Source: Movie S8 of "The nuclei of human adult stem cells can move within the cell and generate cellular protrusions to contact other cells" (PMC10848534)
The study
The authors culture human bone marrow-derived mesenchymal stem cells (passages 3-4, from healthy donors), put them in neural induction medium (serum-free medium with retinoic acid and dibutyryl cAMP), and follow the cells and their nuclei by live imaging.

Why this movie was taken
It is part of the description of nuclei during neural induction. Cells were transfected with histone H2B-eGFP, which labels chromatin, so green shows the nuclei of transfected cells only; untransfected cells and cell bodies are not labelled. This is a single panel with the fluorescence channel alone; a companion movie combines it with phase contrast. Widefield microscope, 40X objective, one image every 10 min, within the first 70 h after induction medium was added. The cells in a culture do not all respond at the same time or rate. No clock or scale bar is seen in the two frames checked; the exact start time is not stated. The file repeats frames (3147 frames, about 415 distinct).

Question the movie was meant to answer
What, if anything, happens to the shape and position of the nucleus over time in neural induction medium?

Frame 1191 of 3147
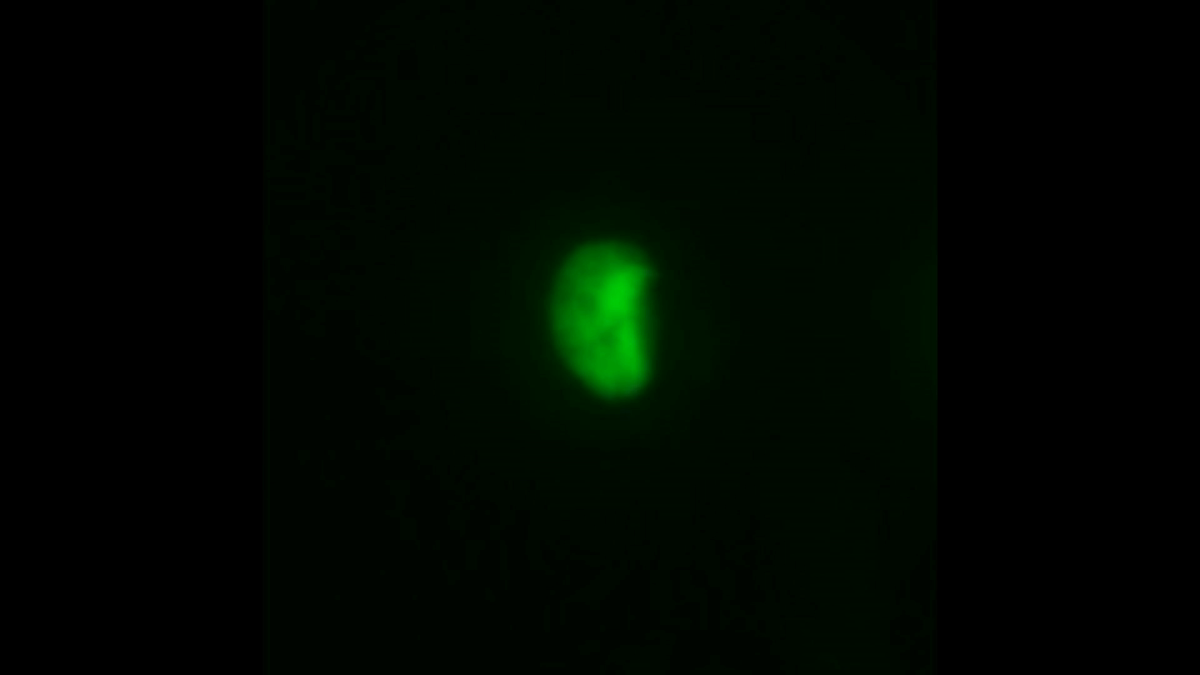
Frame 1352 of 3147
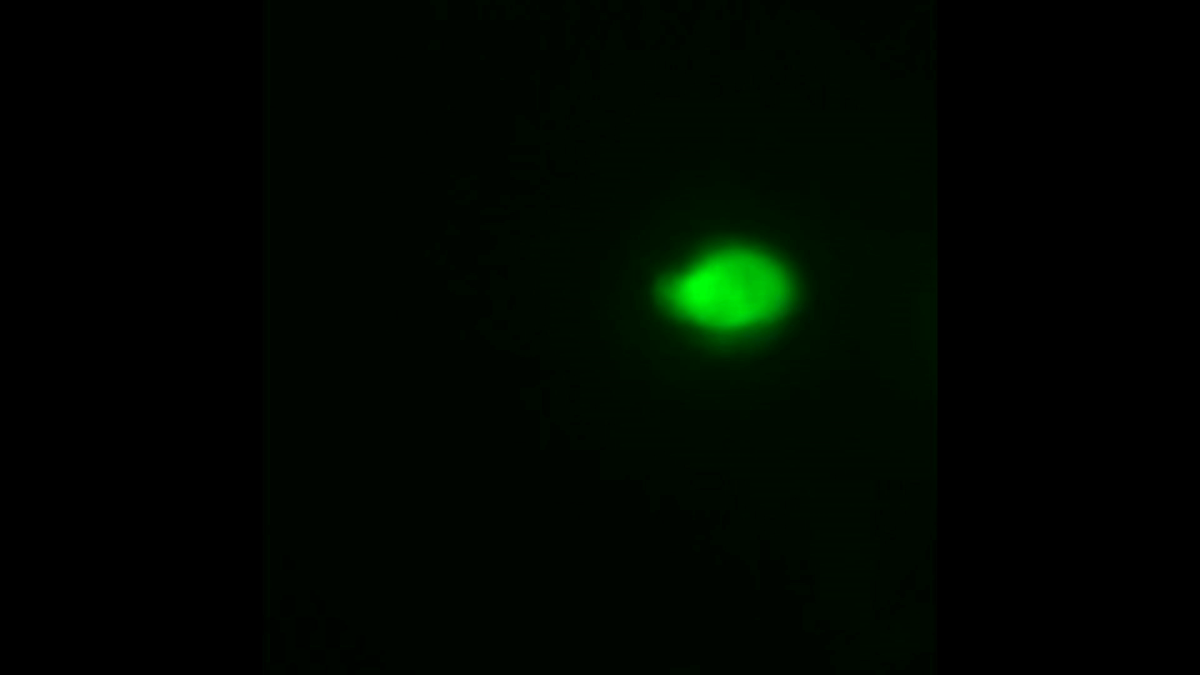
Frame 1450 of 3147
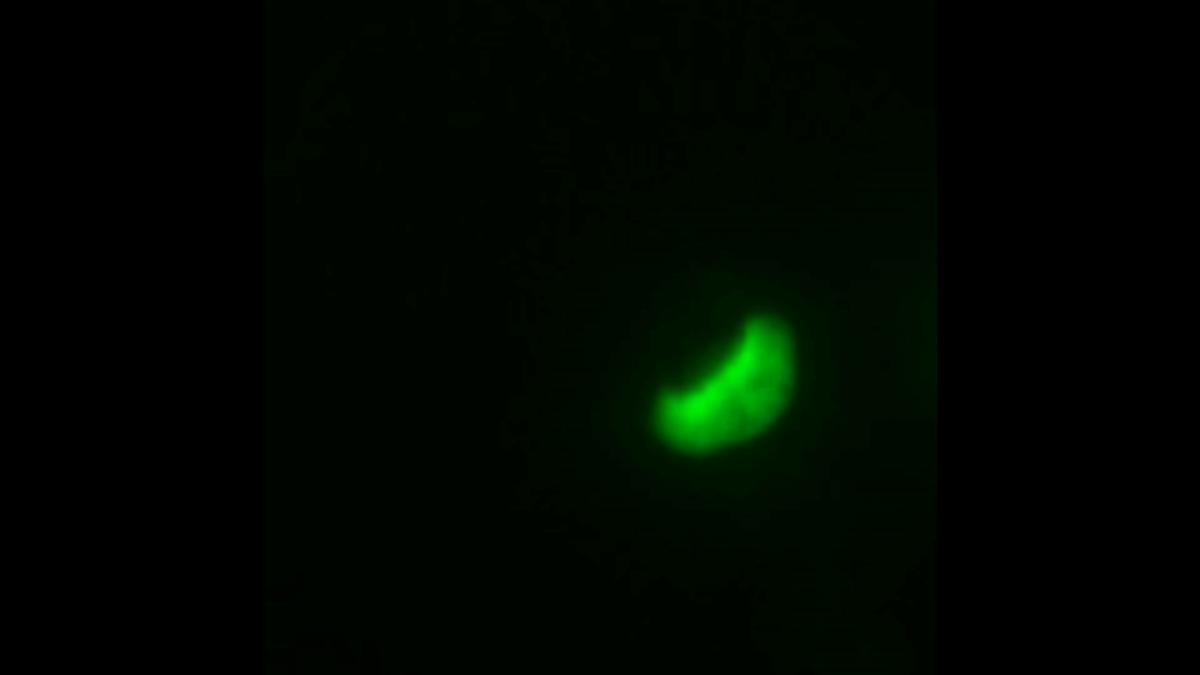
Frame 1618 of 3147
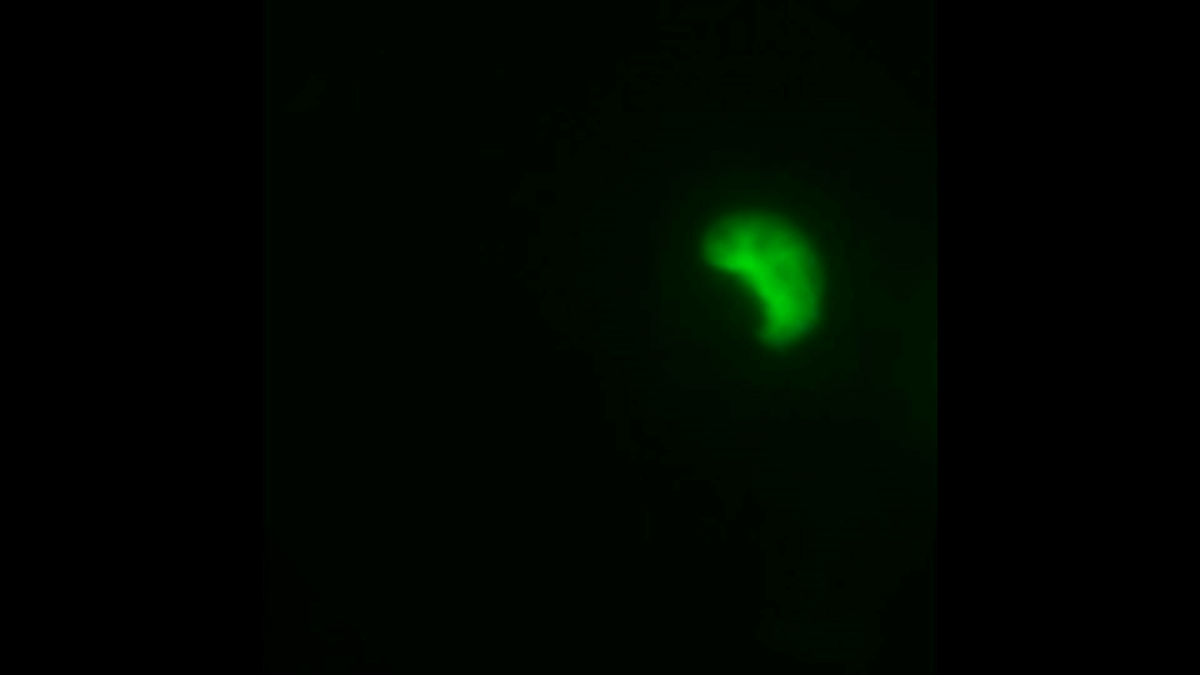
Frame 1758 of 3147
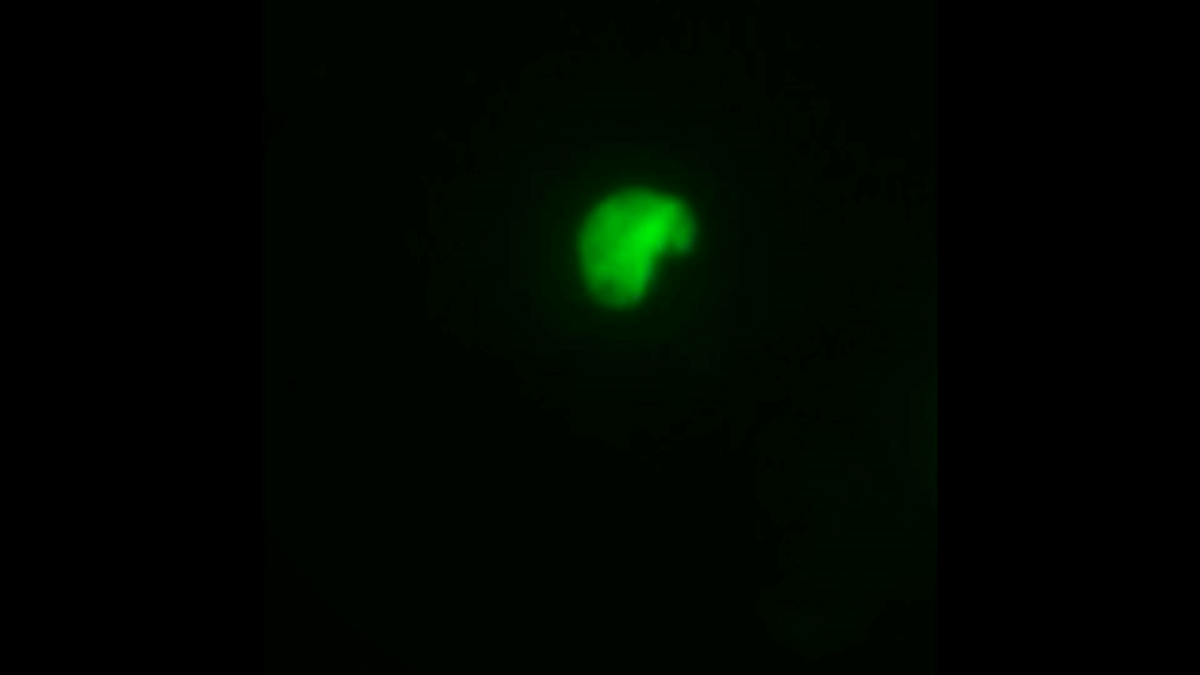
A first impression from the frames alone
The hollow is erased and rebuilt on the opposite side in about two hours or less. A half-moon nucleus becomes a bright compact egg with a trailing tip at 1352 and is a crescent hollowed toward the opposite side by 1425. This natural experiment suggests the indentation is held by a live load from the cell interior, not set into a stiff envelope. One alternative remains open: while nearly round, the nucleus may have spun about 180 degrees and kept its old hollowed face, because chromatin texture cannot be followed through the compact state.

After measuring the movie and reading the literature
Crescent nucleus probably turned; hollow not shown rebuilt
In one cell, a half-moon nucleus crosses from one side to the other, looks round or egg-shaped for about an hour, and reappears with its hollow facing the opposite way, more likely because it turned about half a circle with the same face inward than because one dent was erased and another made.

The test that would decide this, a marked flank followed in three dimensions, cannot be run here. What follows is a best reading of one crossing in one cell.

What is seen. A half-moon nucleus on the left of a rounding cell crosses to the right. Its outline has no hollow for five distinct images (1339-1369), is a compact egg at 1351, has a reversed hollow by 1381 and is a deep crescent by 1405-1429, about 70 min on the paper's clock. Of eight brief losses of the hollow in this movie, only this one reverses it. The summed fluorescence does not fall and repeated frames were removed, so it is not an artefact. The observation holds.

What it means. The reader inferred that one dent was erased and another pressed into the opposite flank, and named the rival: the nucleus turned with its old face. The evidence leans to the rival. An independent nucleus (Movie S14, 1255-1351) makes the same reversal, also losing its measurable hollow, and there the bright face is seen turning from left over the top to right: one of one independent reversals, in three independent movies. In the main movie the bright lip moves broadly counter-clockwise and lies on the same side of the hollow before and after; rotated images fit better than mirrored ones in 90% of pairs. The nucleus then winds on about two turns in the same sense with that face inward, and two of two later full roundings return the same face. Movie S4 shows another nucleus orbiting flat side mostly inward.

What speaks against it. The lip's path has one 98-degree step and two backward steps; its side relative to the hollow was opposite at 390-779 and flips briefly in 12 of 231 later images, so it is no permanent mark. The rotation-over-mirror margin is about half that of visible rotations, its pairs come from one event, and stepwise fits are ambiguous. The hollow also deepened two- to fourfold, so shape did change. Relax-and-rebuild stays possible at about one in seven. Load and envelope stiffness are untested.

In print. Fig. 4 plots this sequence without comment on the hollow; Figs 1, 2, 3, S3 and S4 do not address it. The group's 2022 paper already describes kidney-shaped nuclei moving rapidly around these cells, and dents that come and go with load are known from fibroblasts on microposts. The result is mostly ordinary.

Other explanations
1. Hollow relaxes and a new one forms on the opposite flank (reader's reading), about 14%. For: 5 images without concavity; compact egg; deeper hollow afterwards; ambiguous stepwise fits. Against: the lip sweep and kept lip sign; same face returned in 2 of 2 later roundings; the one independent reversal (S14) is a visible turn. 
2. Tumble through depth over the top or bottom of the cell, same face kept, about 10%, probably mixed with the favoured reading. For: area down about a third from 1321 to 1351, end-on look; Fig. 2B shows tail-less nuclei are thick 3D bodies. Against: a pure flip about the vertical axis predicts mirrored lip order, which fits slightly worse. 
3. Whole-cell rolling as sole cause, about 3%; it would also keep the face. Against: nucleus and cytoplasm exchange sides while the cell stays roughly in place (by eye); Fig. S3A shows another cell keeping its projections. Not measured for this cell. 
4. Focus, intensity or repeated-frame artefact, about 1%. 
'Held by a live load, not a stiff envelope' is untested by any movie: no force, cytoskeleton or lamina was imaged live.

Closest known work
Nearest opened: PMC9712539 (same group and cell system, 2022, passages): nuclei take a kidney-like shape, then 'move rapidly around the cell' (its Fig. S5, Video S8). Same: kidney-shaped nucleus circling. Left as new: only the detail that the outline loses its hollow for about an hour in one crossing, and the evidence on which face it returns with. 
PMC10848534 (source, opened): same event plotted in Fig. 4, hollow not discussed. 
PMC9376816 (opened passages): fibroblast nuclei form and lose deep invaginations as they pass microposts, drop-like; the mechanical idea proposed here is already shown there. Differs: external posts, migrating adherent cells. 
PMC8730821 (abstract only): nucleus shaped irreversibly by viscous stresses. 
PMC12387757 (abstract only): nuclear rotation in isolated epithelial cells; precedent only.

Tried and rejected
Chromatin or nucleolus tracking through the compact state: texture too weak. Stepwise registration through 1345-1375: not decisive. Lip sign as a permanent material mark: rejected, it changed earlier in the movie and briefly later. First segmentation script returned nothing, rewritten. Hollow angle below about 4 px depth treated as unreliable. S14 jump at 1543-1567 checked and set aside as lobe formation. S4 flat-face direction is a crude minimum-extent measure on a saturated overlay (median 192 deg from outward, 5-95% range 143-336), support only.

